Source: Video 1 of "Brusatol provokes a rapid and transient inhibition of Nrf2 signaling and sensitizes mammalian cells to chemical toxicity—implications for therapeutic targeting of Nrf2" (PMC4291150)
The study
The authors test how brusatol, a quassinoid isolated from the plant Brucea javanica, affects the transcription factor Nrf2, which regulates cell-defence genes. Most of the work uses mouse Hepa-1c1c7 hepatoma cells and primary human hepatocytes, with immunoblots and mRNA measurements.

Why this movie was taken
To follow Nrf2 in living cells instead of lysates. The cells are human SK-N-AS neuroblastoma cells stably expressing Nrf2 fused to the fluorescent protein Venus (yellow), under control of the endogenous human Nrf2 promoter region; yellow brightness reports the amount and location of Nrf2-Venus. There is one panel and one field. The cells received 100 nM CDDO-Me, a compound that acts on the Nrf2 pathway, at 0 h, and 300 nM brusatol at 1 h. Confocal imaging, 20× objective, 37 °C, one image every 2 min; the printed clock runs from 0.033 h to 18.554 h. Scale bar 50 µm.

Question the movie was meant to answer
Does the Nrf2-Venus signal change over time after each compound is added, and if so how, when and where in the cells?

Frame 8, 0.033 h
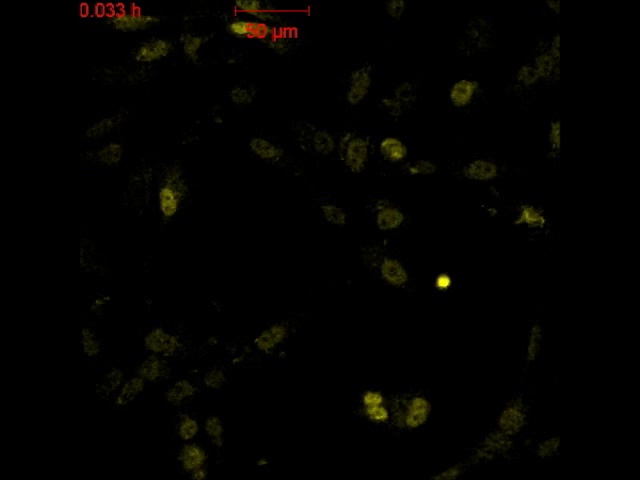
These neuroblastoma cells are poised near their resting Nrf2 level, about two minutes after CDDO-Me, too early for much new protein to have built up. Nrf2 switches on antioxidant and detoxification genes from the nucleus. From other work, unstressed cells keep making it and destroying it within tens of minutes, because Keap1 holds it for ubiquitination by a Cul3 ligase and degradation by the proteasome. Electrophiles such as CDDO-Me modify Keap1 cysteines, so newly made Nrf2 escapes. Nrf2-Venus brightness therefore reports the balance of synthesis and degradation, and the brusatol added at 1 h will test whether that balance can be shifted again.

Most cells already hold a little Nrf2-Venus, concentrated in oval nuclei with only a faint cytoplasmic haze in some, so the basal pool is largely nuclear. Dark holes within several nuclei are probably nucleoli that exclude the fusion. Levels differ severalfold between neighbours, perhaps through differences in reporter expression, stress or cell cycle. The close-up shows one bright nucleus among much dimmer ones. The small, intensely bright round body is probably a rounded or dying cell, and its signal may be partly autofluorescence, so it is a poor guide to Nrf2 regulation.

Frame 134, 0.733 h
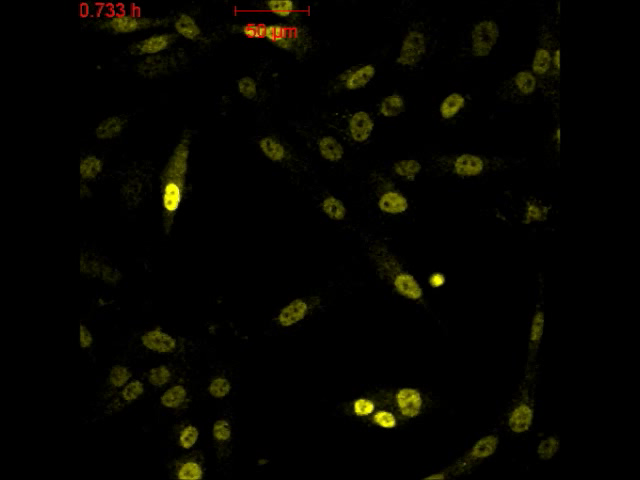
The cells are accumulating Nrf2 in response to CDDO-Me, and almost all of it goes to the nucleus. Nrf2-Venus changes little for about the first quarter hour, then climbs steadily from roughly 0.25 h in most cells, so that a typical nucleus more than doubles by 0.733 h, still before brusatol. The lag probably covers drug entry, Keap1 modification, new synthesis and Venus maturation. Such a quick rise fits stabilisation of newly made protein better than induced transcription, though brightness alone cannot prove this.

The nucleoplasm fills while the probable nucleoli stay dark, and cytoplasmic signal rises only modestly, most clearly along the elongated, strongly responding cell, whose nucleus reaches the display limit by about 0.6 h. Nuclear import therefore seems to keep pace with supply. Nuclei also look sharper, so focus may add a little, but the granular cell dims slightly as its neighbours brighten, arguging against a general gain change; the rounded body is already saturated and cannot test this. Response size varies between cells, perhaps because synthesis rates differ. One initially bright cell does not respond at all: its nucleus dims and begins to shrink, probably because the cell is unhealthy. The paired bright nuclei move apart and could be recent daughters, although no division was seen.

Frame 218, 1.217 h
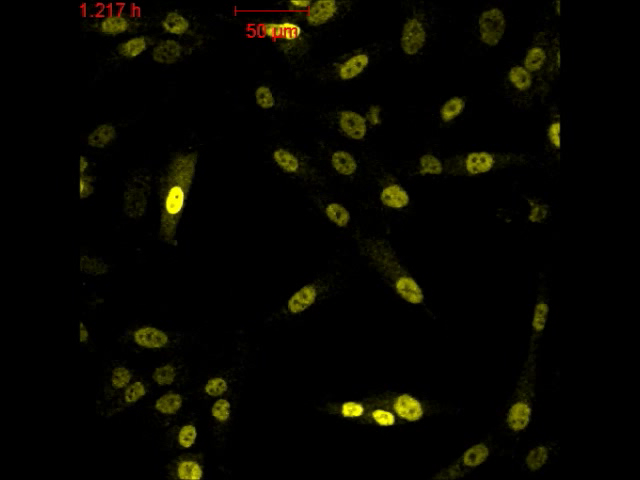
The cells now hold a raised, mostly nuclear pool of Nrf2-Venus, with synthesis and loss apparently closer to balance. Typical nuclei brighten by about another quarter up to 1.1 h, a few minutes past brusatol addition, then change little, and the fusion is neither lost nor moved out of nuclei in the roughly 13 min after brusatol. A slower rise could mean that CDDO-Me is approaching its maximal effect, that brusatol has begun to cut supply, or both; the slowing alone cannot separate them. If brusatol blocks protein synthesis, as other work reports (cited in PMC9496058), a delay is plausible while existing protein decays and already-made Venus finishes maturing.

The strongly responding elongated cell keeps a nucleus at the display limit, so further gain there would be hidden, and its cytoplasmic signal becomes broader as the cell changes shape, so some Nrf2 remains outside the nucleus there. The cell that failed to respond shrinks to a small, irregular body, probably stressed or dying. The rounded body disappears at about 1 h, probably detached, perhaps during compound addition; this says nothing about Nrf2 turnover.

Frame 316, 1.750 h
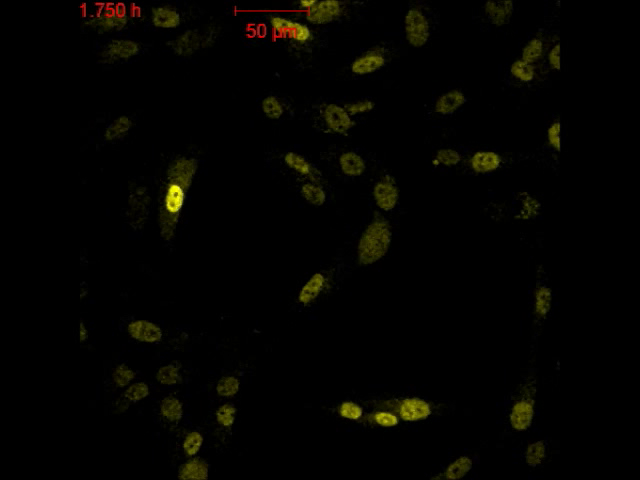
The cells are now losing Nrf2: degradation outpaces synthesis although CDDO-Me was not reported removed. From roughly 1.3-1.4 h, some 20 min after brusatol, nuclear Nrf2-Venus falls in nearly every cell, and by 1.750 h a typical nucleus has lost about 40% of its peak signal; the faint cytoplasmic signal along cell processes fades too. Nrf2 is therefore not simply moving out of nuclei; it is either degraded there or exported and destroyed too quickly to build up. Brusatol could be cutting supply by blocking translation or, as other studies propose, speeding Nrf2 ubiquitination and proteolysis (both reported in PMC9496058); brightness cannot separate these. A natural decline after the CDDO-Me peak also remains possible without a CDDO-Me-only field. Bleaching alone fits poorly, since signal rose earlier, though focus shifts blur a few nuclei. The brightest cells dim too but stay well above their neighbours, as expected if they started with more.

One elongated cell retracts its process and rounds up; between 1.684 and 1.750 h its nuclear boundary vanishes and Nrf2-Venus spreads through the cell. This is probably nuclear envelope breakdown at mitotic entry, not regulated export.

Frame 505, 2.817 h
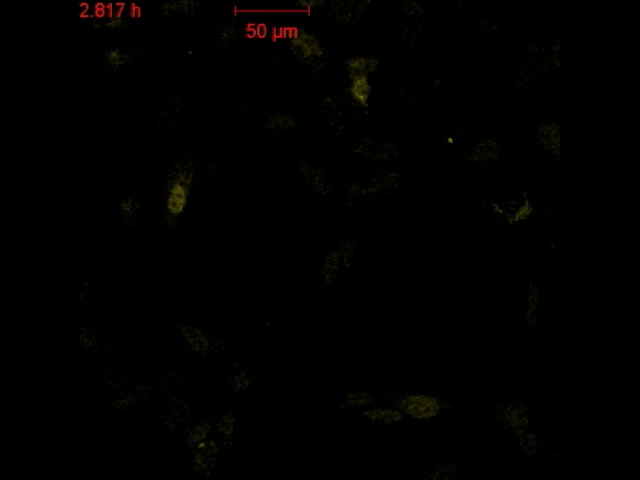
The cells have cleared most of their Nrf2, and degradation continues with little sign of replacement. Nuclear Nrf2-Venus falls smoothly across the hour with a half-time near 25-30 min, and by about 2.5-2.8 h most nuclei barely stand out. They fade in place with no matching cytoplasmic gain, so turnover rather than relocation still fits best. Nearly all cells are now below their starting level, typically at less than half of it. This strengthens the case that brusatol lowers Nrf2, by cutting supply or by speeding destruction: a fading CDDO-Me response alone should stop near baseline. Keap1-independent disposal, such as β-TrCP, may contribute, but brightness cannot identify the route.

The strongest responder dims steadily yet keeps a clear nuclear pool around dark nucleoli. Its half-time, about half an hour, lies within its neighbours' range, so it keeps more because it began with more rather than because its Nrf2 is unusually stable. Granular signal in one cell persists, probably autofluorescence, which argues against a general loss of detection, though blurring suggests some focus drift. The small, irregular cell that had not responded to CDDO-Me rounds into a compact, persistently bright body, perhaps stressed or dying. The presumed mitotic cell rounds, then fades beside its neighbour; no daughter nuclei can be resolved.

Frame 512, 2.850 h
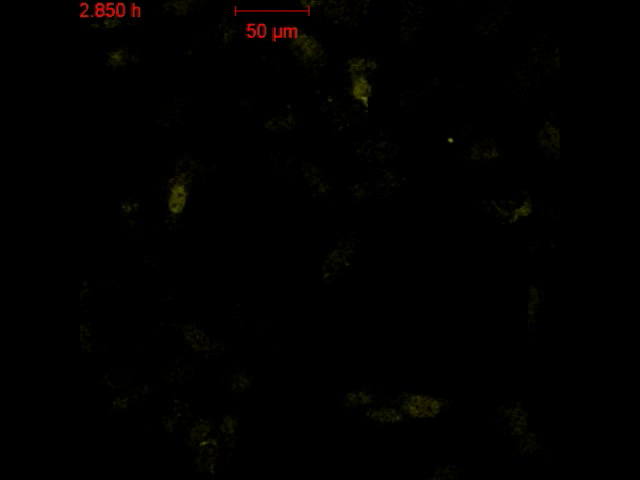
The cells show no clear new change over these two minutes: the remaining Nrf2-Venus stays where it was, and differences between the frames are within normal flicker. With the fall now this slow, any further loss is too small to see at this interval, so the pause does not show that synthesis has resumed or degradation has stopped.

The strongest responder still keeps its fusion in the nucleus around dark, probable nucleoli, with faint signal beside it, so the remaining pool is not visibly leaving the nucleus. Brightening the image shows weak, patchy signal in many other cells, which means clearance is incomplete or that autofluorescence now makes up much of what is left. At this level brightness gives only an approximate measure of Nrf2, but nuclei plainly visible at the start are now almost gone, so the pool is still below its resting level. The contracted, irregular cell keeps its uneven signal, which remains unreliable as a readout of Nrf2.

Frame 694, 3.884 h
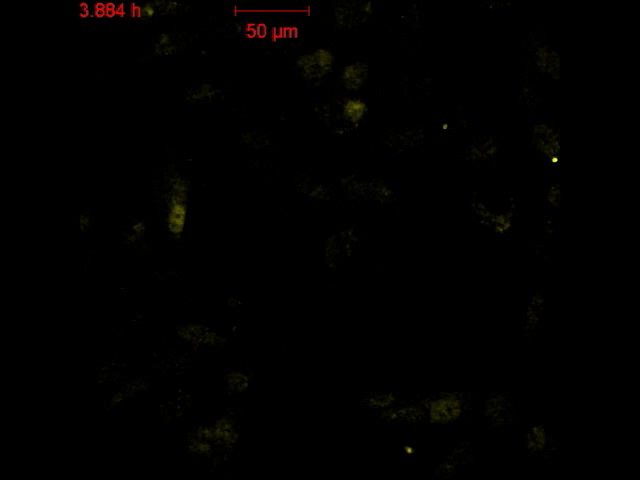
The cells pass the low point of their Nrf2 and begin to regain a little. Nrf2-Venus keeps falling slowly to a minimum at about 3.2-3.4 h, then turns up slightly by 3.884 h, so synthesis has probably started to outpace destruction about two and a half hours after brusatol. The gain is small and uneven: many cells still show only faint, patchy signal, some of it probably autofluorescence, and none is near the CDDO-Me peak. Any CDDO-Me still acting on Keap1 has therefore rebuilt little of the pool, consistent with brusatol still limiting it.

The strongest responder shows the turn best: its nucleus dims until about 3.2-3.4 h, then brightens by roughly a third. The nucleus also narrows, which concentrates its contents, but its total signal rises too, so compaction does not explain all of the gain. The brightest nucleus of a small cluster fills as well. The granular cell stays level, arguing against a gain change, although better focus may help some cells. Granules arranged around a dark centre there are more likely autofluorescent vesicles than Nrf2.

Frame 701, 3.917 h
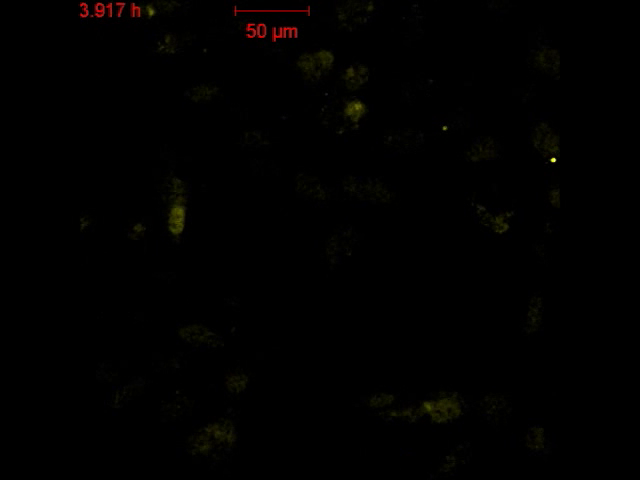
The cells show no measurable change in Nrf2-Venus over these two minutes. The slow gain since about 3.4 h is too gradual to show over such an interval, so it neither strengthens nor weakens the case that synthesis is beginning to return while brusatol still limits most of the pool.

The strongest responder keeps a nucleus clearly brighter than the weak signal beside it, so its remaining and newly made Nrf2 is still largely nuclear. In the small cluster, the brightest cell now shows a small bright patch at its edge. A compact bright speck that lay in the cell-free space beside the cluster two minutes earlier has gone from there, so the patch is probably that fragment drifting across the cell, not new or relocated Nrf2. Dark holes in this cell are probably nucleoli.

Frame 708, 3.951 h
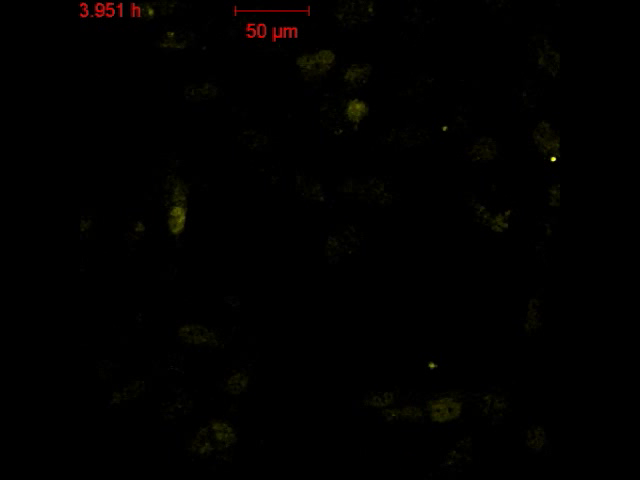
The cells show no measurable gain or loss of Nrf2-Venus across the field in these two minutes; any continuing recovery is too slow to see at this interval, and autofluorescence could hide small changes. The strongest responder keeps its fusion mainly in the nucleus, with the weaker signal still beside it.

In the small cluster, the brightest cell again shows a nucleus with dark, probable nucleoli, so some Nrf2 is probably nuclear there. The patch at its edge has gone, and a compact bright speck now sits in the cell-free space on the other side of the cluster. A similar speck lay on the near side four minutes earlier, so one fragment has probably drifted across the cell in three successive images; it says nothing about Nrf2 synthesis. Several nuclei look slightly crisper, so focus may account for part of any apparent brightening over this interval.

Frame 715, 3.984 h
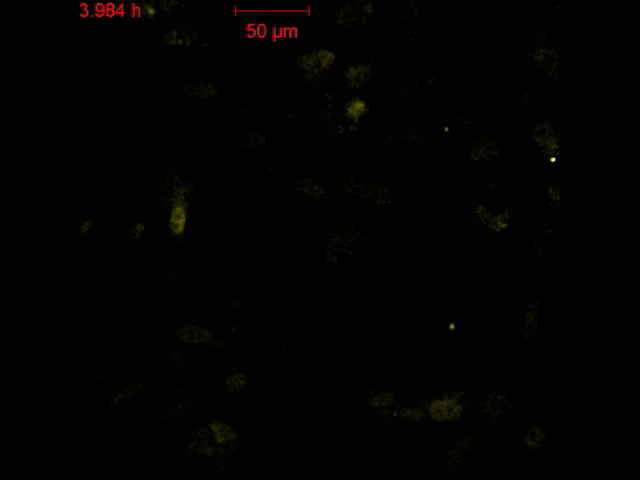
The cells show no consistent gain or loss of Nrf2-Venus in these two minutes, so any slow recovery remains below what this interval can reveal. The strongest responder keeps its fusion mainly in the nucleus, with weaker signal beside it. The brightest cell in the small cluster also holds its signal in place; its dark, probable nucleoli look less distinct, more likely from focus or compression than from Nrf2 entering them.

The only clear change lies outside the cells. The bright speck in the cell-free space is now roughly 30 µm farther from the cluster, if it is the same object. About 15 µm per minute is far faster than these cells would be expected to crawl, and no cell body is visible around it. This strengthens the reading of a drifting fragment, with no bearing on Nrf2 recovery.

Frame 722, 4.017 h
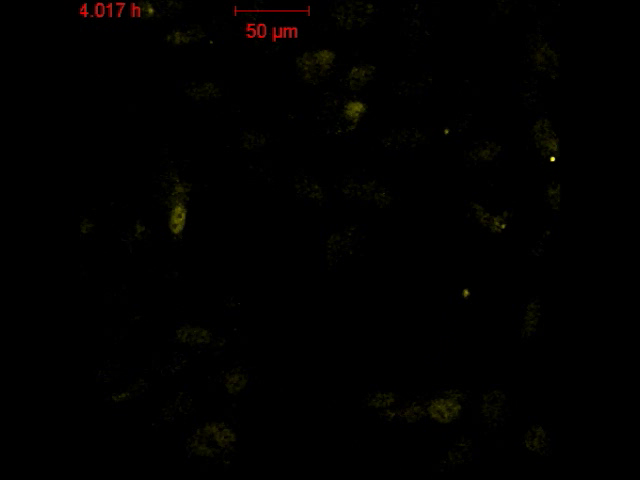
The cells show no consistent change in Nrf2-Venus over these two minutes, but set against the low point near 3.3 h the pool is now clearly a little larger. The strongest responder's nucleus is about 40% brighter than at that minimum, and several other nuclei, including the brightest of the small cluster, have also gained, so synthesis is probably returning slowly. Most cells remain close to the autofluorescence floor. The strongest responder keeps its fusion mainly in the nucleus, where a dark, probable nucleolus shows more clearly, and the cluster nucleus again has a textured, rounded form; the crispness of this single image may owe something to focus or compression.

The speck in the cell-free space, if it is the same object, has travelled about another 25 µm away from the cluster. Two other bright specks and the surrounding cells barely move, so stage drift cannot explain it; a fragment carried by the medium remains the best reading. The granular cell shows one brighter granule at its edge, probably an autofluorescent vesicle shifting or coming into focus, since its signal otherwise stays patchy and weak.

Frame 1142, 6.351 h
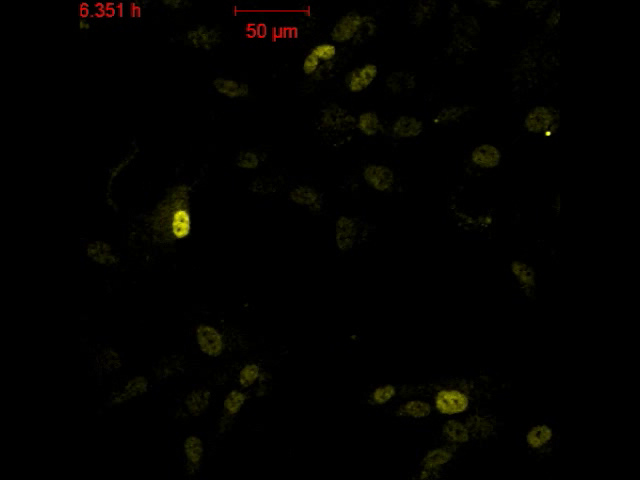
The cells are rebuilding their Nrf2 in earnest, so the suppression is reversible: synthesis again outpaces degradation. Nrf2-Venus, already creeping up by 4.017 h, climbs steadily in most cells to 6.351 h without visibly levelling off; typical tracked nuclei roughly triple. This second rise is much slower than the first, as expected if translation returns gradually while brusatol is inactivated or its effect wears off. CDDO-Me may still be protecting the new protein from Keap1, but the movie cannot separate that from ordinary resynthesis.

New Nrf2 again collects in nuclei around dark, probable nucleoli, so import still works; the strongest responder, whose nucleus also nearly triples, gains a broader cytoplasmic haze. Nuclei look crisper, so focus or cell flattening may contribute, but the granular cell stays weak and the compact, irregular body does not brighten, arguing against a general gain change. The low point near 3.3 h was therefore a turning point, and the slight gains after it were early recovery rather than flicker.

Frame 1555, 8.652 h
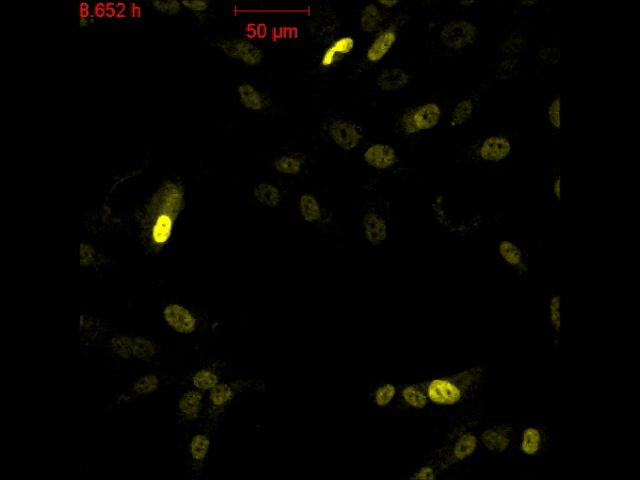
The cells keep rebuilding their Nrf2, so synthesis still outpaces degradation more than seven hours after brusatol. Nrf2-Venus rises gradually in most nuclei, and cells that were barely visible at 6.351 h now show defined nuclei with dark, probable nucleoli. This slow, shared climb without a clear plateau fits continuing recovery of translation, with CDDO-Me perhaps still shielding new protein from Keap1. The granular cell stays weak, which again argues against a general gain change.

The strongest responder's nucleus is now near the display limit, but its cytoplasmic signal strengthens too, most clearly after about 7.5 h. Supply there may be outrunning import or cytoplasmic degradation, although the cell also becomes narrower, which could concentrate the signal. The bent, two-lobed nucleus, or closely apposed pair, brightens strongly as it narrows, so compaction may add to real accumulation. Cells crawl and regroup, and one dimmer cell comes to lie against a brighter neighbour, so Nrf2 recovers in cells that remain motile.

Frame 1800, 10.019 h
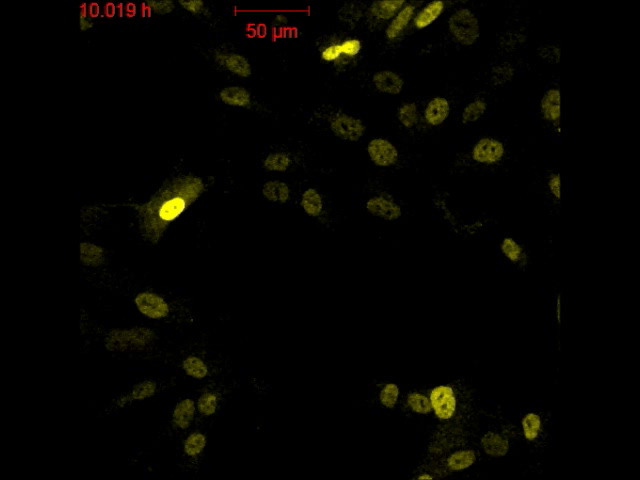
The cells now hold a recovered, mostly nuclear Nrf2 pool, and the rebuilding has slowed: most nuclei brighten only slightly or stay level between 8.652 and 10.019 h. Synthesis and degradation are therefore moving back toward balance, probably because translation has largely recovered while degradation removes more as the pool grows. CDDO-Me may still help set this level, but the movie cannot show how much. Dark, probable nucleoli remain clear, and neighbouring cells keep their large differences in Nrf2.

The strongest responder's nucleus is too near the display limit to reveal further gain. Its cytoplasmic signal spreads to both sides of the nucleus as the cell broadens and its nucleus becomes more central, so reshaping explains much of this change without requiring export. The very bright two-lobed nucleus, or apposed pair, becomes more dumbbell-shaped, but no completed division is visible. The dim and bright neighbours that had come together separate from about 9.5 h, confirming two motile cells rather than one with cytoplasmic Nrf2.

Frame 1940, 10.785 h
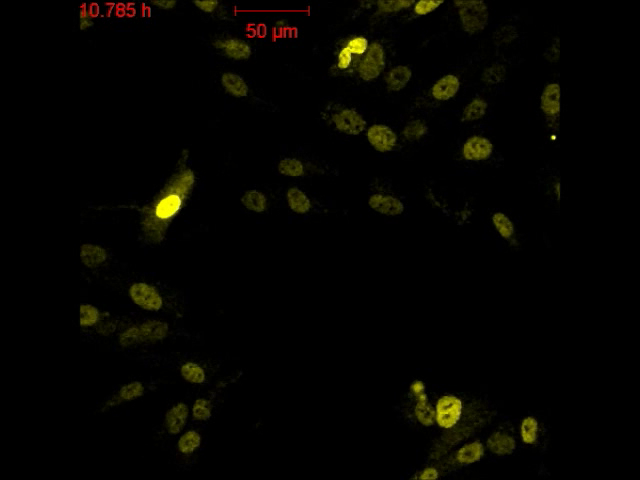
The cells now hold their recovered Nrf2 pool near steady state: most nuclei keep similar Nrf2-Venus over these 46 min, so synthesis and degradation look nearly matched. The fusion stays nuclear around dark, probable nucleoli, and large differences between cells persist.

One cell in the small cluster is probably dying by apoptosis. Its oval nucleus shrinks and brightens by about 10.3 h, then gives way to a small round body with smaller fragments against its neighbour. The brightening probably reflects compaction rather than new Nrf2. Mitosis fits less well, as no pair of daughter nuclei appears, and one death cannot be attributed to either compound.

Shape also changes brightness elsewhere. A bright, slender nucleus migrates beside the two-lobed one and becomes broader and dimmer, so flattening may dilute its signal, although some loss is possible. The strongest responder narrows again and extends a thin process, without clear loss from its near-saturated nucleus. The two-lobed nucleus, or pair, turns but does not visibly separate.

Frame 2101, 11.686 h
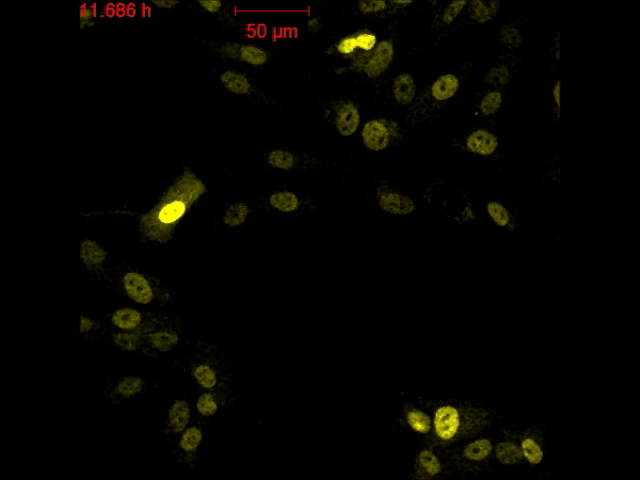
The cells hold their recovered Nrf2 pool near steady state for almost another hour. Most nuclei keep similar Nrf2-Venus around dark, probable nucleoli while they turn and migrate, so synthesis and degradation remain nearly matched more than ten hours after brusatol, with no overall drift from nucleus to cytoplasm.

The strongest responder retracts its upper tip and broadens, and small nucleolus-like holes become easier to see in its nucleus. The nucleoplasm stays at the display limit while the nucleus grows slightly in outline, so the clearer holes point to flattening or focus rather than loss of Nrf2.

In the small cluster, the round body and its fragments move onto the adjacent dim nucleus by about 11.1-11.25 h and stay over one side of it, where together they look like a single brighter oval. The dim nucleus and its nucleoli remain visible beside the bright body in the intervening images, so the condensed remains are overlying their neighbour, or perhaps being engulfed by it; the first cell has not regained its shape. The apoptosis reading stands, and this local brightening is not new Nrf2.

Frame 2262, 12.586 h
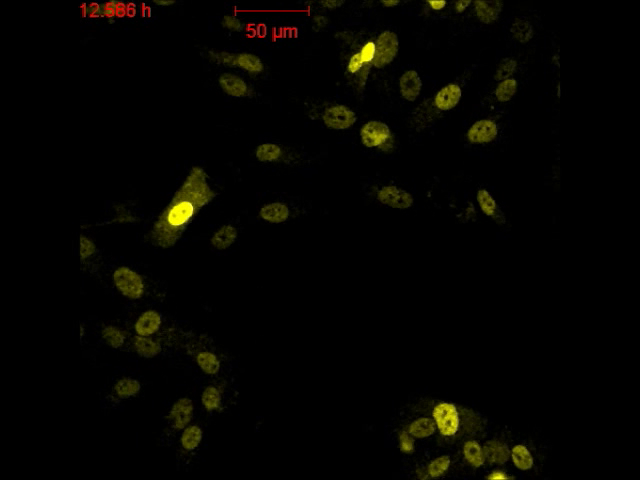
The cells still hold their recovered Nrf2 pool near steady state. Most nuclei keep similar Nrf2-Venus around dark, probable nucleoli; a few look slightly dimmer, but by no more than reshaping or focus could cause. The strongest responder's nucleus shows its nucleolus-like holes clearly while its cytoplasm narrows to a pointed upper end; its nucleoplasm remains at the display limit, so its pool persists without visible loss.

In the small cluster, the condensed body slides off the dim nucleus from about 11.8 h, leaving that nucleus intact with its nucleoli, and by 12.586 h the body lies apart and is fainter, probably partly out of focus. Two separate objects confirm the overlap, and a loosely attached remnant of a dead cell remains the best reading, though unproven.

The two-lobed nucleus, or pair, rotates and its lobes become unequal, the lower one smaller and dimmer, without visible separation. A very bright, hazy body without nucleoli flickers at the lower margin from about 12 h, probably a rounded cell partly out of focus; other bright objects at the margins are probably cells moving in, not newly induced ones.

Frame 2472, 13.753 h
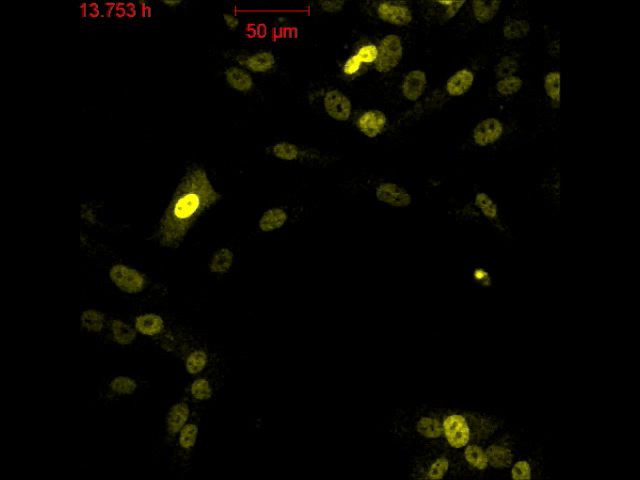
The cells still hold their recovered Nrf2 pool near steady state: Nrf2-Venus stays nuclear around dark, probable nucleoli, with no shared rise or fall, so synthesis and degradation remain nearly matched while cells migrate. The strongest responder keeps its very bright nucleus; its cytoplasm only changes outline.

In the small cluster, the bright body returns to the dim nucleus, shifts to its edge by 13.153 h, then detaches at about 13.28 h. Successive images follow it across the cell-free space for roughly 110 µm in about ten minutes, until it nearly stops by 13.45 h. At around 11 µm per minute it was probably carried or rolled rather than crawling. The intact nucleus left behind supports a dead-cell remnant, whose brightness does not report Nrf2 regulation.

The two-lobed nucleus, or pair, stays joined while its lobes become similarly bright again, so the earlier inequality probably reflected shape or focus. One nearby nucleus becomes lumpy, perhaps through overlap with a neighbour. A nucleus entering at the margin confirms immigration.

